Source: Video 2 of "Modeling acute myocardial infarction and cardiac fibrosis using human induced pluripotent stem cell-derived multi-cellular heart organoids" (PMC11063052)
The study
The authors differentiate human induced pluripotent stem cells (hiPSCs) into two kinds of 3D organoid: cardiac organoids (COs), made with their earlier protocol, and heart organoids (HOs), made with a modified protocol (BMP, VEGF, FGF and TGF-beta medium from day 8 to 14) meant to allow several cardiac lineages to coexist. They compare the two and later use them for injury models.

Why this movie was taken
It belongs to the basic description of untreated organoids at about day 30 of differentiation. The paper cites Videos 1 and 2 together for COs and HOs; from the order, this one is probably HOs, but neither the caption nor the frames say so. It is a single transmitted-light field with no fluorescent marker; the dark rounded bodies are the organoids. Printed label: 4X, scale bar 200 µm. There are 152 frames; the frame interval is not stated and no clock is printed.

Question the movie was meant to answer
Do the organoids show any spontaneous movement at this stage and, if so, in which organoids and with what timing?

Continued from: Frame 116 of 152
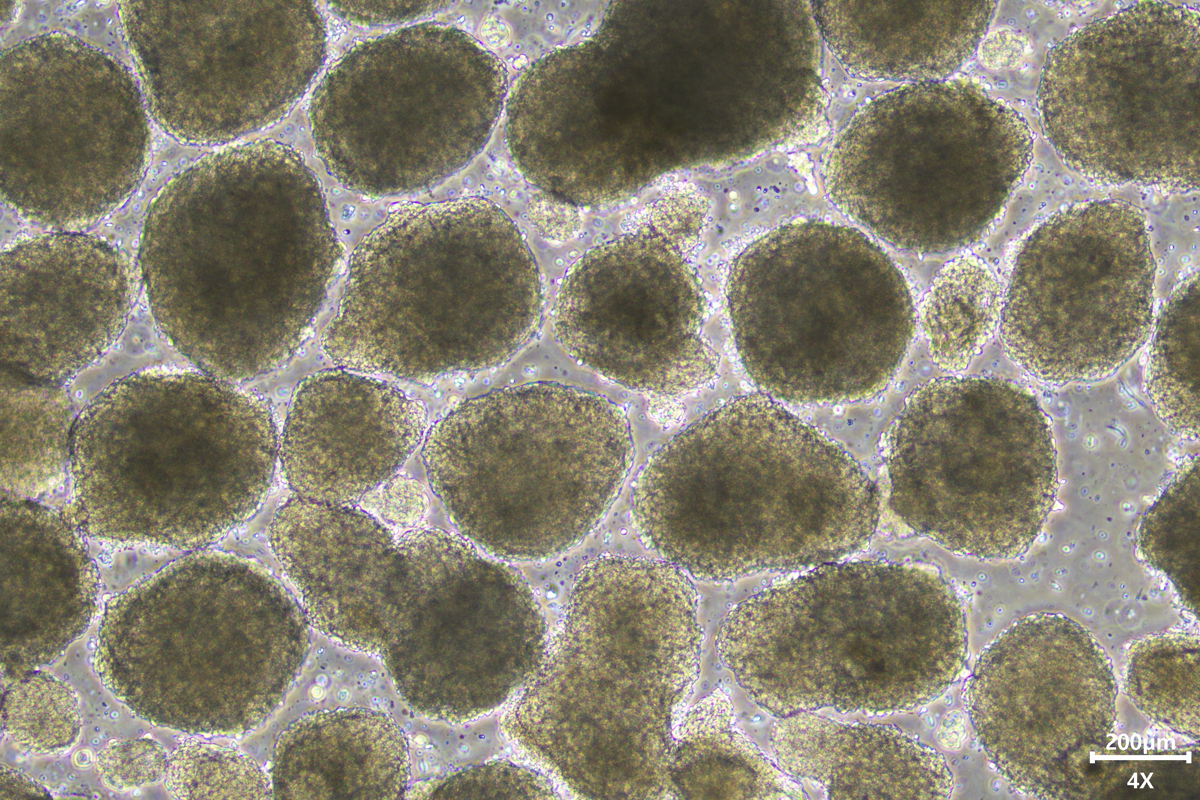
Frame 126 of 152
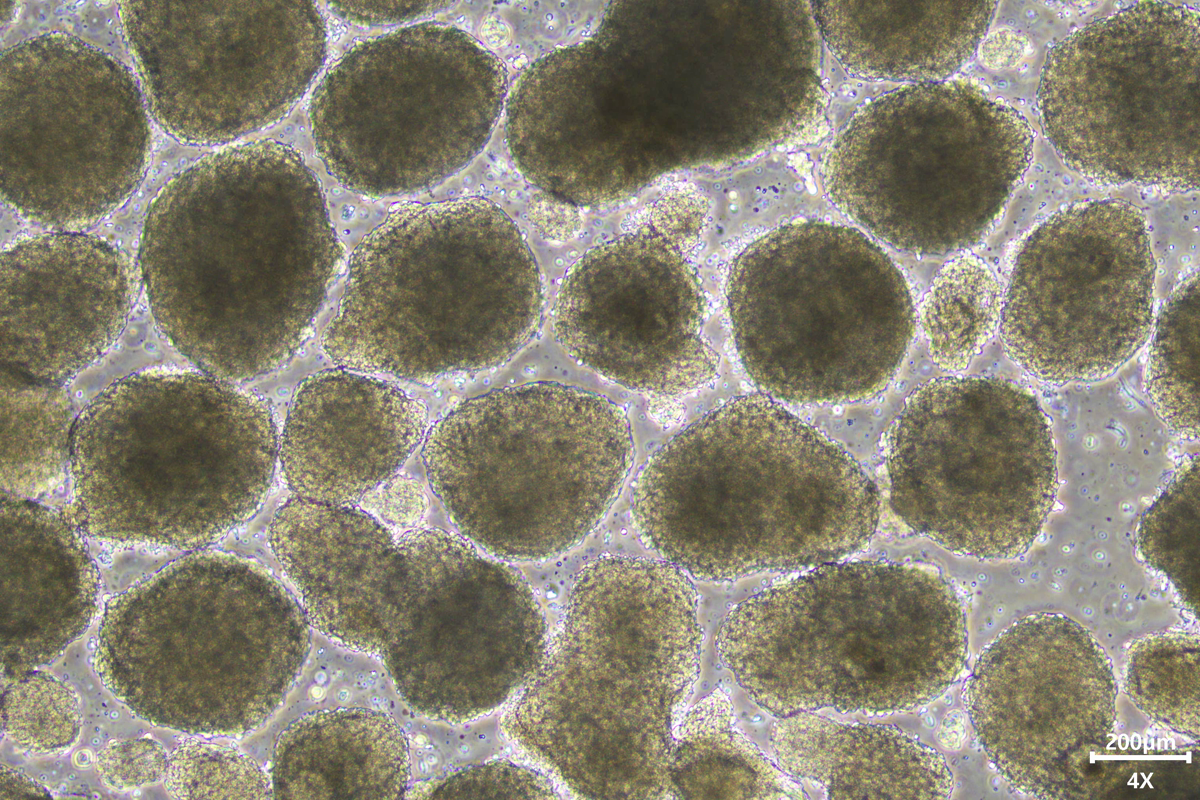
The two organoids held in contraction now relax. The small round one above the two-lobed organoid lets go from about frame 119 and is largely back by frame 124; the two-lobed tissue it had tugged returns with it. The organoid above the small translucent aggregate releases its margin around frames 122 to 126. Each thus completes a third pull, hold and release, with a contracted phase of about 16 frames that fills over a third of its cycle.

The organoid beside the aggregate and the fused tissue remain at rest, as their earlier intervals predict. The waisted organoid is now overdue, and the pale organoid at the lower end of the open medium, which fired at frames 9 and 42, has shown no further beat of its own. The pointed organoid and the small lobed one near the centre have not contracted visibly at all. They may lack enough coupled cardiomyocytes, or be electrically quiet; transmitted light cannot tell these apart.

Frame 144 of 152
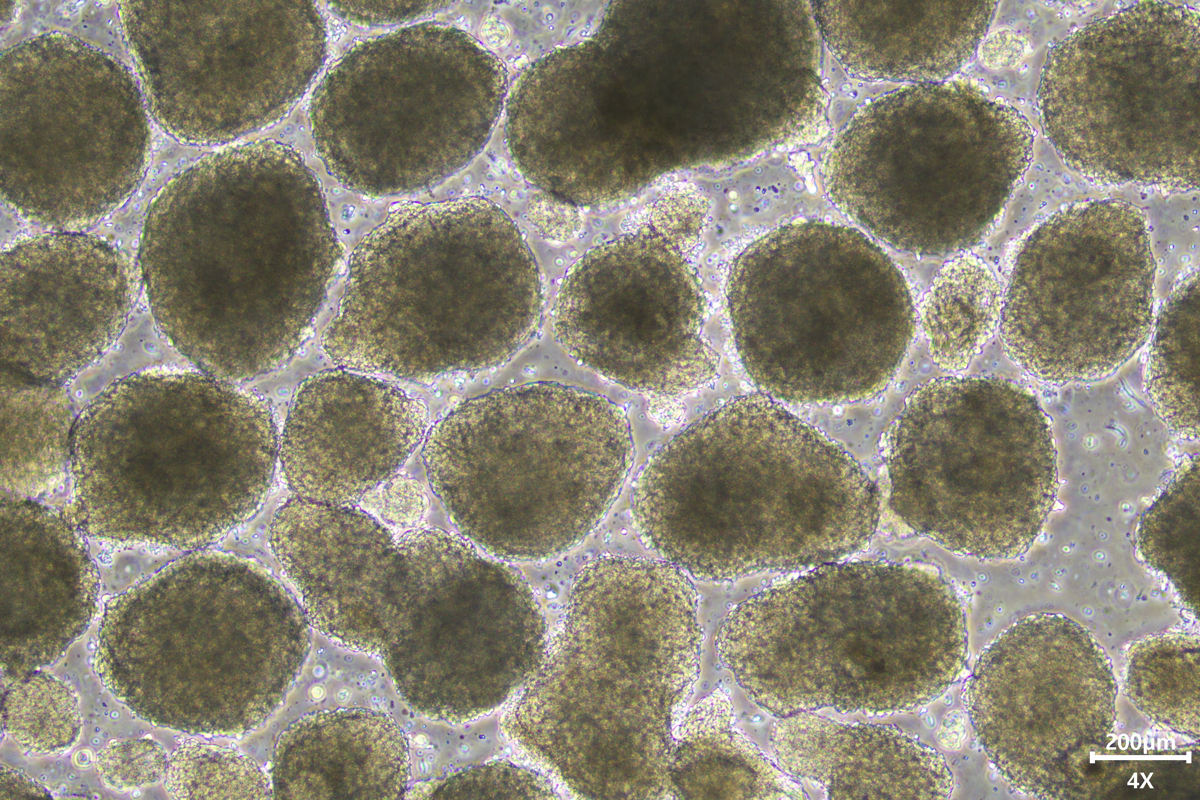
Some organoids fire while previously steady ones fall silent. The edge-cut organoid next to the large ovoid one contracts at frame 129, 79 frames after its last clear beat, and is relaxing near frame 140. The oval organoid below the pointed one contracts at about frame 132, pushing its pale lobe outward for a few frames, about 50 frames after its previous beat. At about frame 140 the organoids cut off by the field edge beside the lower-left one pull again, by about 2 µm, keeping close to their earlier spacing of about 37 frames.

The fused tissue, due near frame 128, does not contract, and neither does the organoid beside the small translucent aggregate, due near frame 137. Both had beaten three times at 36 to 41 frame intervals, so their pacemakers have slowed, paused or failed to trigger the tissue. Since other organoids still beat, the pause is not a loss of all activity in the dish. It also exposes how independent the tissues are: a silent organoid is not rescued by an active one elsewhere in the field.

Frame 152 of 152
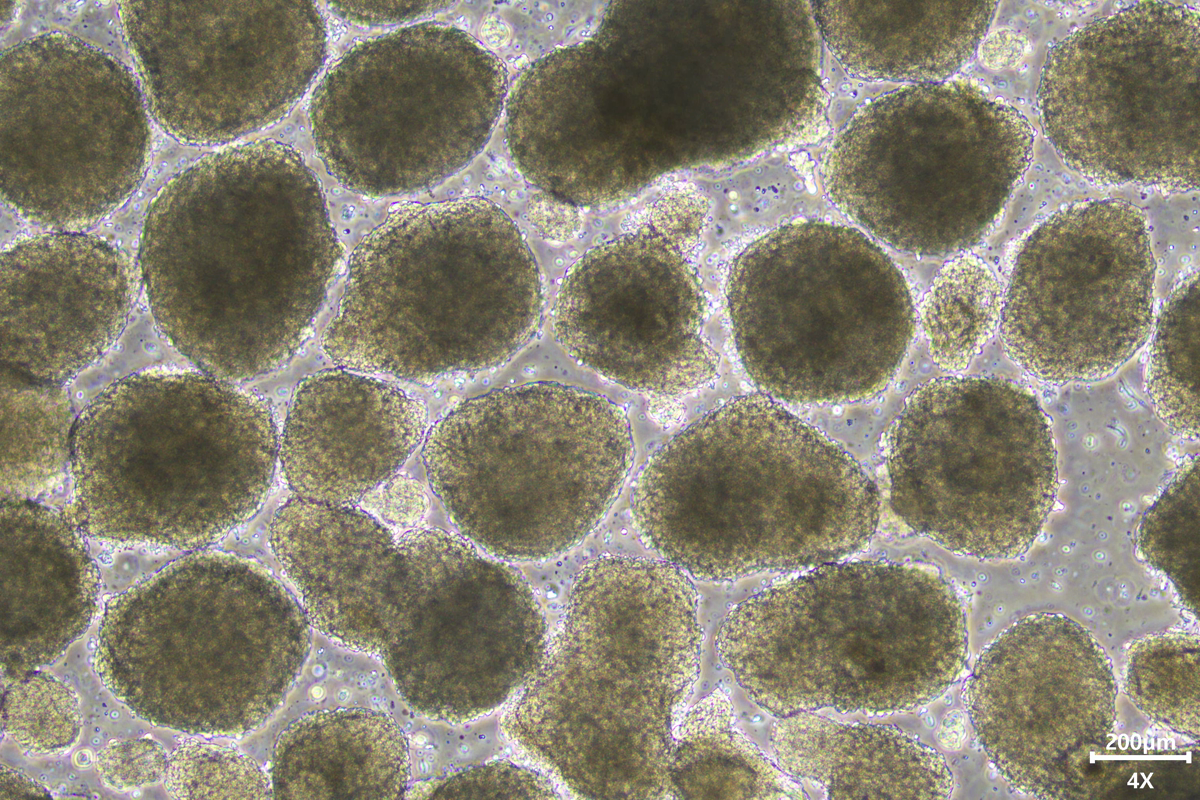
The movie ends with one organoid just starting to beat and many at rest. In the last frame the small round organoid above the two-lobed one shifts its free margin inward by nearly 2 µm, in the same direction as at frames 29, 70 and 106. This is probably the onset of a fourth contraction, 46 frames after the third, but its hold and recoil fall outside the recording. The edge-cut organoids beside the lower-left one are letting go after their pull at frame 140, and the one next to the organoid beside the aggregate moves by 1 to 2 µm at frame 147.

The fused tissue and the organoids above and beside the small translucent aggregate stay relaxed. The first and last of these have now missed the beat their earlier intervals predicted. The lower-left organoid never repeats its contraction of frame 17.

Across the whole recording, then, several organoids contract spontaneously, each with its own timing and contraction length. A calcium reporter would show whether the silent stretches are missing impulses or impulses too weak to move the tissue.

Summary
The organoids are compact tissues grown from hiPSCs, in which cardiomyocytes are expected but not labelled. Several of them beat spontaneously. In each, the tissue shifts by 2 to 7 µm within two to four frames, holds, and returns more slowly. Spontaneous depolarisation, calcium-driven shortening, and then calcium reuptake with elastic recoil would produce that sequence, although the movie reports only the movement.

The large fused tissue contracts at frames 8, 47 and 88; the organoid above the small translucent aggregate at 21, 66 and 108; the one beside the aggregate at 24, 60 and 99; and the small round one above the two-lobed organoid at 29, 70 and 106, with a probable fourth onset at 152. The waisted organoid fires at 10, 44 and 80, the oval one at 51, 83 and 132 (and is relaxing at frame 1), and the pale one at the lower end of the open medium at 9 and 42. The lower-left organoid contracts once, at 17. Other organoids, such as the pointed one, show no beat. Touching tissues are often dragged by 1 to 2 µm.

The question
Yes: the organoids move spontaneously, and each active one keeps its own time. Most intervals are 33 to 45 frames, but the oval organoid's are about 32 and 50. The order of firing between neighbours changes from beat to beat, so there is no field-wide rhythm. Contraction length also differs, from a few frames in the oval organoid to about 20 in the one above the aggregate. Beating is not perfectly regular: the fused, waisted and aggregate-side organoids miss their expected next beat in the last third, while others continue. Beats per minute cannot be given, because the frame interval is not stated. Small movements below about half a micrometre would be missed, and mechanical stillness does not exclude electrical activity.

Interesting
1. Contact does not synchronise these organoids. The two-lobed organoid moves only about 1 µm when its small round neighbour fires, and the aggregate follows the organoid beside it, which looks like passive dragging. In other work, two separate hiPSC cardiac spheroids beat independently until a shared surface compressed both, and then beat together (PMC8313529). Confidence in independent rhythms is high; in passive dragging, moderate. Calcium imaging across contacts, with connexin 43 staining, would test it.

2. Contraction length seems to be a property of each organoid: about 7 frames held beside the aggregate and 15 to 20 above it, repeated over three beats. Differences in action potential duration, calcium handling or stromal content could cause this. The difference is clear, the cause a guess. Voltage and calcium imaging of the same organoids, then staining for cardiomyocyte and stromal markers, would separate these.

3. In the oval organoid the pale lobe bulges outward as the tissue fires. Probably muscle in the dark end squeezes a softer or poorly contractile lobe, though rocking of the whole body could contribute. Confidence is low. Sectioning for troponin T, or filming from the side, would test it.

